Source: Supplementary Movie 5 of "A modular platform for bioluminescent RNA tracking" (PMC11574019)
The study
The authors build "RNA lanterns", two halves of the split luciferase NanoBiT fused to the RNA-binding coat proteins MCP and PCP. Both bind a short RNA tag (M-3-P, one MS2 and one PP7 aptamer); when they sit on the same tagged transcript, the luciferase can assemble and emit light with its substrate, furimazine, without excitation light.

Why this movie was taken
It is one of three sample movies (3-5) of a model transcript, CDK6, during cellular stress. Live HEK293T cells stably expressing the lanterns were transfected with CDK6-M-3-P-IRES-GFP (the Methods name StayGold as the fluorescent protein) and given furimazine and sodium arsenite. The single greyscale panel is luminescence, reporting assembled lantern; no fluorescence channel or cell outline is shown. 40x oil objective, EMCCD camera; 90 s acquisitions, taken continuously for 60 min according to the supplement. The file has 62 frames, some repeated, so time per frame is unsure. No clock is printed. Scale bar (white, bottom right) 20 µm.

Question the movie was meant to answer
Where is the luminescence from tagged CDK6 RNA, and does its brightness or distribution change over time in arsenite?

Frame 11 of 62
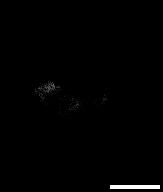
These HEK293T cells carry the two lantern proteins, MCP and PCP, each fused to one half of NanoBiT. The halves associate only weakly by themselves (PMC10265822), so little light is expected until one M-3-P tag holds both on the same transcript; the assembled luciferase then oxidises furimazine and emits a photon. Signal therefore reports tagged CDK6 RNA with lantern bound, but its strength also depends on furimazine supply and enzyme activity. Arsenite activates the kinase HRI (PMC7064201), which phosphorylates eIF2α and blocks initiation, and ribosome-free mRNAs can then condense into stress granules. Endogenous CDK6 mRNA is among the transcripts enriched there in U-2 OS cells (PMC10651888), so redistribution of the tagged RNA is a fair expectation.

The cells start dark. Lantern light first appears at about frame 3 and climbs to this frame, as expected if furimazine is entering or lantern is assembling. It is still weak and uneven, with one stronger patch roughly 9 µm across, a fainter neighbour of similar extent and a small spot beyond it. They are probably RNA-rich cytoplasm of one or several cells, but without outlines I cannot assign cell or nucleus. Even camera noise is absent from the surroundings, so dim cells there could be hidden below the display's black level. The fine speckle is probably sparse photons and compression, not granules.

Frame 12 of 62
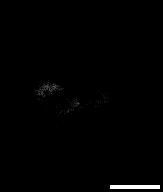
Tagged CDK6 transcripts still hold assembled lantern in the same three places, with no change in brightness or distribution beyond photon noise. The strongest source remains a broad patch of about 10 µm, its neighbour is weaker and uneven, and the far spot is now fainter and more diffuse. That these sources recur argues that they are real pools of lantern-bound RNA, while their shifting internal texture is probably low photon counts and compression.

In other work, freely diffusing mRNPs can cover several micrometres in 90 s, so one acquisition would blur them into a cytoplasmic haze, and only RNA that is anchored or condensed should stay compact. The weaker source has a brighter point roughly 1 µm wide near where one appeared before. It could be an arsenite-induced granule, but two noisy frames cannot separate that from local cell thickness or chance, so this interval shows no stress response.

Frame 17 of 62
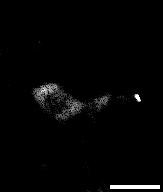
The tagged CDK6 pool emits more and more light through this interval, and the increase reveals its cytoplasmic layout. The two nearer sources extend toward each other until they border a dimmer centre roughly 8 µm wide, within an outline about 20 µm long. This probably corrects my neighbour reading: they look like two sides of one cell's cytoplasm around a nucleus poor in lantern-bound RNA, although no nuclear marker confirms it. The third source, joined by a faint bridge, could be an extension of that cell or another cell.

All three brighten gradually, which suggests a shared cause, probably furimazine entering the cells. New transcripts, slower RNA decay under stress or more lantern binding could also contribute, and luminescence alone cannot separate them. The cytoplasmic signal stays diffuse, so no stress granules are evident. The intense spot beyond the third source appears only in this frame, without a precursor; a cosmic-ray hit on the camera is likelier than sudden RNA condensation.

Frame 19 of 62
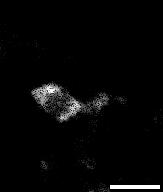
Lantern output from tagged CDK6 RNA keeps rising over both frames, with its cytoplasmic layout preserved. The two caps flanking the dim centre brighten most in absolute terms, and the band toward the third source fills in, which makes a continuous cell extension more plausible, though a touching neighbour remains possible. The presumed nucleus also gains some light, probably from cytoplasm above and below it, although nuclear transcripts or lantern assembled without RNA could contribute.

Faint patches well away from this cell now emerge too, probably weakly expressing cells crossing the detection limit. A rise shared by separate cells favours furimazine entry over a burst of transcription in one cell, but arsenite also reaches them all, so a stress effect on RNA or enzyme is not excluded.

The brightest part of the larger cap recurs as a broad zone, more like thick cytoplasm than a stress granule. The intense distant spot vanished within one frame, supporting the cosmic-ray reading.

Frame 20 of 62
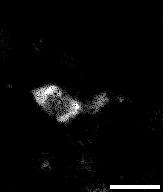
The main cell's tagged CDK6 pool brightens by about a fifth in one step, and its RNA stays in the cytoplasmic caps around the dim presumed nucleus. The smaller cap gains most, by about a third, and strengthens at its corner facing the third source. The third source also gains roughly a fifth, in step with the cell as a whole, while the band linking the two stops filling in. The shared gain fits one cell with an extension, but a separate neighbour supplied with the same substrate would behave alike.

The distant faint patches recur and brighten too, which supports their being weakly expressing cells and fits furimazine still entering every cell. RNA or lantern amount may differ locally within the main cell, although differences this small could be photon noise. Light appears to even out across the larger cap partly because its brightest points now reach the display limit.

The brightest corner is about 3 µm wide and grades into its surroundings. A stress granule below this resolution is possible, but thick cytoplasm is likelier, so arsenite-driven condensation is still not shown.

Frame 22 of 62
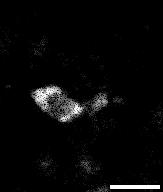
The main cell's tagged CDK6 pool is levelling off, gaining only about 5% over two steps, while its layout shifts slightly and stays cytoplasmic. The distant cells still brighten clearly, as does the third source, by about a tenth. Furimazine is therefore probably still reaching cells; the main cell may be nearer its limit of substrate, RNA or lantern, although clipping of its brightest points hides some gain and the black level exaggerates gains in dim cells.

The larger cap extends farther along one side of the presumed nucleus. The smaller cap first brightens as a continuous band, then becomes less even as moderate signal spreads inward, leaving the darkest area, about 5 µm across, beside the larger cap. The cell edge also indents slightly between the caps, so changing cell shape or thickness could be moving cytoplasm over the nucleus. RNA entry into the nucleus is not needed to explain this, and the inward spread rests on one noisy frame.

The bright corner merges into the band, then re-emerges with broad edges, favouring thick cytoplasm over a stable granule. Arsenite-driven condensation remains unshown.

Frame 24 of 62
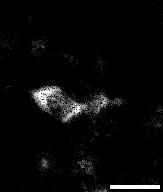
The main cell now redistributes tagged CDK6 RNA along its cytoplasm while its total light stays level. The smaller cap first gathers into a bright band along its outer edge, then narrows and dims as signal extends from its corner toward the third source. A bridge about 2 to 3 µm wide joins them, and a fainter tail continues beyond, giving a chain roughly 17 to 19 µm long. This revives the possibility of one RNA-carrying cell extension, though a touching neighbour still fits. Probably the cell is changing shape and carrying cytoplasm with it; small focus shifts could contribute.

The inward spread I described last time does not persist as such: the interior pattern changes in each frame, and its darkest part now lies near one margin. That favours changing thickness and photon noise over nuclear RNA entry.

The distant weak cells still gain by about a third or more, so furimazine may still be entering them after the main cell has levelled off. In one of them, light concentrates within about 3 µm and recurs there. It could be a thick part of that cell, and is too broad and isolated to call a stress granule.

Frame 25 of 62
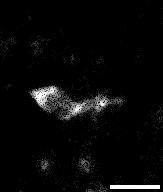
The main cell's cytoplasm continues to change shape, carrying tagged CDK6 RNA toward the third source. The lantern-lit bridge widens to about 4 µm and becomes nearly continuous, the smaller cap's outer corner draws in by about 1 µm, and the edge between the caps indents further. This strengthens the case for one cell with a long extension, though overlapping neighbours would look alike. Total light seems roughly steady, so redistribution explains more of this step than rising furimazine. The presumed nucleus is now more evenly dim, consistent with cytoplasm lying over it.

Within the third source, light concentrates into a spot about 2 µm wide. A bright area was already there in the previous frame, so a cosmic ray is less likely than for the earlier distant spot. Its size would allow a large stress granule or a cluster, but a thickened part of the extension is equally possible. The test is whether it stays compact while the surrounding cytoplasm dims; the main cell's caps still grade smoothly.

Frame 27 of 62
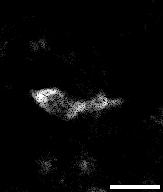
The compact spot in the third source fails the test I set: its light first spreads through that source, then reappears as an arc a few micrometres long on the far side, around a dimmer middle. A large, stable granule should have stayed compact, so a thick, moving part of the cytoplasm with photon noise is the better reading. Small or short-lived stress granules are not excluded.

The main cell continues to remodel gradually. The smaller cap's outer end shifts about 2 µm toward the third source while the bridge remains filled, as if cytoplasm carrying tagged CDK6 RNA is being drawn that way. The larger cap thins to a curved band, and a faint rim now nearly closes around the dim centre, which supports a presumed nucleus poor in lantern-bound RNA.

The main cell's lantern output drops by roughly a tenth, lost from the larger cap and the cell body, while the third source holds its light. Movement of cytoplasm into the extension could explain part of the body's loss but not the fall in the total. The distant weak cells are about steady, so furimazine supply need not yet be falling everywhere; thinning out of the focal plane, local substrate use or RNA loss could contribute.

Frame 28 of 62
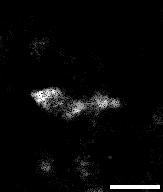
The main cell's cytoplasm keeps shifting, and the tagged CDK6 RNA now separates into clearer pools instead of a continuous chain. The bridge from the smaller cap to the third source dims along its length, while the third source fills into a patch whose bright part is about 4 µm wide. Its tail rounds up and draws back by no more than about 1 µm. Probably cytoplasm is gathering into thicker parts of a thin process, like beads on a strand; two touching cells pulling apart would look similar, so the one-cell reading loses some support.

The arc I described last time does not persist, and the faint rim that nearly closed around the presumed nucleus opens again on one side, so both were probably thin cytoplasm near the noise limit. The refilled patch has graded edges and does not show a stress granule. The main cell's total slips by a few per cent, continuing the small fall of the previous interval, while the distant weak cells only flicker. That is the beginning of a decline more than a plateau, but its cause is open.

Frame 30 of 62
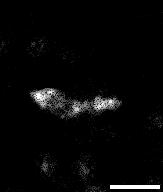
The third source now gathers its tagged CDK6 RNA into one elongated body about 11 µm long and 5 µm wide. Its patch and rounded tail fuse without the tip advancing, so the beading I described last time did not continue. It gains about a tenth in light, and its faint fringe draws in as the body brightens, which probably means that cytoplasm is becoming thicker and more compact; better focus could add to this. The rest of the main cell dims over the same steps and the distant weak cells do not gain, so a general rise in furimazine cannot explain it.

The smaller cap loses nearly a fifth of its light, mostly along its outer edge, leaving a brighter area 2 to 3 µm wide that peaks and then fades. Dim signal fills much of the bridge, but a narrow darker notch persists beside the third source. RNA-rich cytoplasm could be flowing through a constriction, yet two touching cells changing independently now fit at least as well.

The larger cap concentrates toward its outer corner with graded edges. None of these broad, changing patches shows arsenite-driven granules. Total lantern output keeps slipping, so transfer toward the extension is superimposed on a slow decline.

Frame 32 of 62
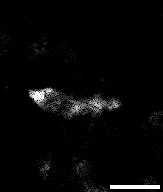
The main cell now concentrates its tagged CDK6 RNA at the outer corner of the larger cap, and this builds steadily over both steps. The corner becomes an intense area about 6 µm across while the rest of that cap dims, so redistribution explains this better than rising furimazine; the distant weak cells do not brighten. Probably the cytoplasm is thickening or rounding up there, perhaps as the stressed cell contracts, though a focus change could contribute. The area's inner edge has become steeper, so RNA condensation deserves more weight than before. It is large for a single stress granule, and saturation would hide a cluster of smaller ones. Persistence with resolved puncta would support condensation.

The third source dims and splits into a broad patch and a small tip, so the single body I described last time was transient. The notch beside it fills again, weakening both the constriction idea and the case for two separate cells.

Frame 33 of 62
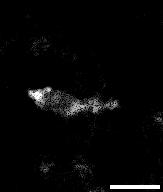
The main cell keeps its richest pool of tagged CDK6 RNA at the outer corner of the larger cap, but the build-up has stopped there. The intense core shrinks to about 3 to 4 µm and its inner side grades off again, so the steep edge that led me to give condensation more weight has not lasted. Two rounded lobes, each about 2 µm wide, now stand out at the cell margin on either side of the core; one was already visible last time. They could be RNA clusters, but their position at the edge fits small bulges or folds of cytoplasm at least as well, perhaps as the stressed cell contracts.

The smaller cap brightens again as a band about 9 µm long that leads into the bridge, while the third source loses about a quarter of its light and a thin neck separates its tip. Cytoplasm may be shifting back toward the main cell. Dim light covers the presumed nucleus more evenly. The distant cells only flicker in this step, but the main cell's total has by now fallen by more than a quarter from its peak. Redistribution alone cannot account for that, so falling furimazine or lantern activity, RNA loss or a change of focus must be considered.

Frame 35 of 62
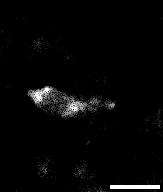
The main cell appears to keep drawing tagged CDK6 RNA back from the third source, extending the shift suggested last time. The third source loses nearly half its light over both steps, its tip shrinks to about 2 to 3 µm and pulls in by 1 to 2 µm, and the neck between them is now almost dark. Meanwhile, the smaller cap gains about a quarter and gathers into a brighter area about 3 to 4 µm wide beside the bridge, so the cell's total hardly changes. Retraction of a thin process into the cell body would fit, but loss of focus or fading of a separate neighbour could also dim the third source.

In the larger cap, the outermost lobe fades while the other lobe first broadens into the core, then brightens again. Such merging favours connected folds or bulges of cytoplasm over discrete RNA granules, although that lobe's persistence leaves a cluster possible. The presumed nucleus remains dim.

The distant cells all weaken across this interval, the first time they clearly fade together. That points to something shared, such as furimazine running down, lantern inactivation or arsenite-driven RNA loss, while redistribution explains what happens inside the main cell.

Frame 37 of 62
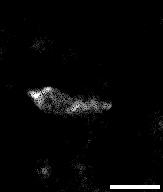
The main cell's extension now refills with tagged CDK6 RNA while it keeps shortening, so my reading of RNA being drawn back into the cell body does not hold. The inner part of the third source rejoins the smaller cap first, with the tip still held by a thin neck; the neck then fills too, giving a continuous band from the smaller cap to the tip. The tip has pulled in by a further 1 to 2 µm, and the smaller cap's bright area dims into a slanting streak. Probably a shortening process is thickening as cytoplasm spreads into it. This favours one cell with an extension, though neighbours pressed together could look alike.

In the larger cap, core and inner lobe merge into one band along the outer edge, then separate again as the outermost lobe brightens. This supports folding or bulging cytoplasm over stable RNA granules.

The main cell's total falls by about a tenth and is now a third below its peak. The distant cells flicker without recovering the light they lost in the previous interval. Declining furimazine or lantern activity is likely, but arsenite-driven RNA loss would look the same.

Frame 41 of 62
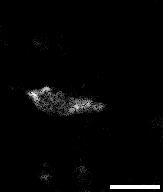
The main cell's extension keeps shortening at its far end while its tagged CDK6 RNA consolidates into one tapered body. The tip draws in by about 2.5 to 3 µm, slowly at first and then slightly faster, while the cell's opposite end stays put, so focus or stage drift alone is an unlikely cause. The smaller cap and third source fill into a continuous wedge and the neck disappears, though a faint gap returns near the tip. Retraction into one cell body is now the better reading, probably driven by cortical contraction or lost adhesion; whether arsenite causes it is unknown.

The larger cap's core narrows and dims, while its inner lobe broadens and then sharpens again at the margin, more like a fold than an RNA granule. The presumed nucleus stays dim.

The main cell loses another 15% or so of its light, and the distant weak cells fade further, so the shared decline continues. Two of those neighbours also shift slowly away from the main cell, by 1 to 2 µm, while one on its other side hardly moves, so cells are changing position individually. Furimazine consumption, lantern inactivation or RNA loss could each explain the fading, as could a small focus shift.

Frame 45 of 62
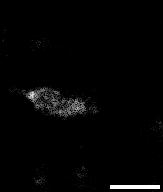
The main cell keeps shortening from the extension side, while lantern output from tagged CDK6 RNA continues to fall, by nearly a fifth over these steps. The tip draws in by roughly 3 µm and dims, though fading exaggerates the retraction, and a gap reopens behind it. The smaller cap's slanting streak spreads into a rounded mass as the cell edge indents above it, so cytoplasm is probably rounding up as the process retracts.

In the larger cap, the inner lobe stays bright at first, then fades into a thin rim, as expected of a fold flattening rather than a stable granule. The corner core alone persists, about 3 µm wide and without resolved puncta; thick cytoplasm remains likelier than condensed RNA. A faint strand several micrometres long beyond it may be a thin process or a weak neighbour.

The distant cells dim further too. Furimazine depletion or enzyme inactivation would fit, but arsenite-driven RNA loss or focus drift is not excluded.

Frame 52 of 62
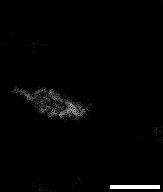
The main cell now spreads the tagged CDK6 RNA of its brightest corner into a thin process on the side opposite the shortening extension. The core stays compact at first, then narrows, elongates outward and fades into a continuous strand about 8 µm long and 2 µm wide. The strand gains light while the cell as a whole dims by a fifth, and its far end, where a faint patch had recurred since the distant cells first appeared, hardly advances. Cytoplasm therefore probably filled an existing process as the corner thinned, and the weak-neighbour reading loses support. This dispersal also argues that the core was thick cytoplasm, not a stable RNA condensate.

At the other end, the gap behind the tip closes and the tip merges into the rounded smaller cap, leaving a faint fringe; the end has drawn in by a further 3 to 4 µm. That cap's brighter streaks appear only late and change between frames, so they are not evidence of granules. The presumed nucleus stays dim.

The distant cells fade close to the detection limit, and the black level makes this look steeper than in the brighter main cell. Those on the smaller-cap side also continue to move away, by a few micrometres. Furimazine depletion or lantern inactivation remains plausible, but RNA loss under arsenite cannot be separated from them.

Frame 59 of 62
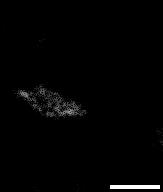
The main cell now shortens from both ends, so contraction is no longer confined to the extension side. The thin process draws in by 1.5 to 2 µm while its tagged CDK6 RNA shifts from the base toward the tip, leaving a short, blunt stub about 3 µm wide. The opposite end retracts early by about 2 µm, then extends again slightly and tapers. Opposed movements argue against stage drift and fit cortical contraction or lost adhesion, although fading exaggerates them and arsenite's role is unproven.

Between the stub and the rest of the larger cap, the margin bulges outward late in the interval. Its bright point, 1 to 2 µm wide, spreads and dims within a few frames, more like a small protrusion or bleb than a lasting RNA granule. It lies close to where the inner lobe recurred earlier, so a fold that comes and goes at one part of the margin is also possible. The smaller cap's streaks likewise dissolve into a diffuse patch.

The presumed nucleus is harder to delimit as the main cell loses another fifth of its light. Most distant cells are almost undetectable, but one at the side of the field stays faintly visible without dimming further. Substrate depletion, lantern inactivation and RNA loss are still unresolved.

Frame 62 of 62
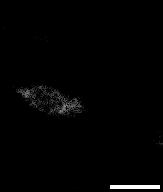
The main cell ends the movie with its tagged CDK6 RNA still in the cytoplasm, richest at the two ends and weaker over the presumed nucleus, which is easier to make out again in the last frame. Lantern light in the stub shifts about 1 µm toward its base, and the smaller cap's streak spreads, then re-forms nearer the cell body. The extension end holds at first, then draws in by roughly 1 µm, close to what fading alone could produce. The side bulge flattens into a smoother margin, which fits a transient protrusion better than an RNA granule.

The cell dims by a further tenth or so, to about a quarter of its peak, and distant cells barely register except one. Furimazine depletion or enzyme inactivation is probable, but RNA loss is not excluded. Overall, RNA distribution followed cell shape. The one compact focus that lasted, at the larger cap's corner, finally drew out into the thin process, so it was probably thick cytoplasm. This argues against large, stable condensates here, but small stress granules would be missed: in U-2 OS cells only about 12 to 14% of reporter mRNAs entered arsenite-induced granules (PMC12455590). Without an untreated control the changes cannot be assigned to arsenite.

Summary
These HEK293T cells make MCP and PCP fusions that, when held on one M-3-P-tagged CDK6 transcript, assemble NanoBiT and oxidise furimazine to give light. Output therefore depends on RNA, bound lantern, substrate and enzyme activity together. Times are frame numbers: no two frames repeat the same noise, and 62 separate 90 s exposures would last about 93 min, not 60.

Light first appears at about frame 3 and rises to a peak near frames 23-25, revealing cytoplasmic caps around a dim presumed nucleus, while weaker cells cross the black level. A shared rise is best explained by furimazine entry. There is no long plateau: the main cell's light is down by about a tenth at frame 27, a third at frame 37, and to about a quarter of its peak at frame 62. The distant cells follow, fading clearly from about frame 33. During frames 24-37 tagged RNA also shifted back and forth between the cell body and a third source, probably the cell's own extension. From about frame 33 the extension shortened and merged into the body, while a thin process filled at the opposite end by frame 52. Substrate depletion or lantern inactivation is probable.

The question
The movie answers this partly. Luminescence lies mainly in probable cytoplasm, around a dim centre that is clear in frame 22 and weaker but visible in frame 62. Brightness does change, rising from frame 3 to about 23-25, then falling almost continuously to frame 62. Distribution also changes (frames 22, 30, 37, 62), but it follows cell shape. Most bright areas spread, split or merged. One compact focus, at the larger cap's corner, lasted from about frame 31 to 50 but then drew out into the thin process, so it was probably thick cytoplasm and large stable condensates are unlikely. Endogenous CDK6 mRNA is enriched in arsenite-induced granules in U-2 OS cells (PMC10651888), but only about 12 to 14% of reporter mRNAs entered them in another study (PMC12455590). A granule holding about 1% of this cell's light would usually be lost in the noise and natural folds, so small granules could be missed. Without a nuclear marker, untreated control or known arsenite timing, neither compartment nor cause is settled; the paper's other sample movies are also arsenite-treated.

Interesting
First, the lit region shortened from roughly 38 to 27 µm: the extension end retracted by about 16 µm while the opposite end lies about 5 µm farther out. Neighbours on the smaller-cap side moved away by roughly 7 to 9 µm and one on the other side moved about 2 µm the opposite way, so this is not stage drift. It could be polarised migration or stress-induced contraction. I am confident of the shape change but not that it was all one cell. A membrane dye, with and without arsenite and a ROCK inhibitor, would test it.

Second, most distant cells nearly vanished while the main cell stayed visible. The display cuts off everything below a black level, which alone makes dim cells seem to fade faster, so confidence in a real difference in RNA stability or lantern activity is low. Unclipped raw counts would test this first; adding fresh furimazine, with an RNA-independent luciferase control and single-cell RNA measurements, would then separate substrate, enzyme and RNA.

Third, tagged RNA repeatedly collected at the cell ends. Thick cytoplasm is likelier than RNA localisation (moderate confidence). Ratios to a volume-filling fluorescent protein, with G3BP1 imaging and single-molecule FISH, would distinguish thickness, localisation and small granules.

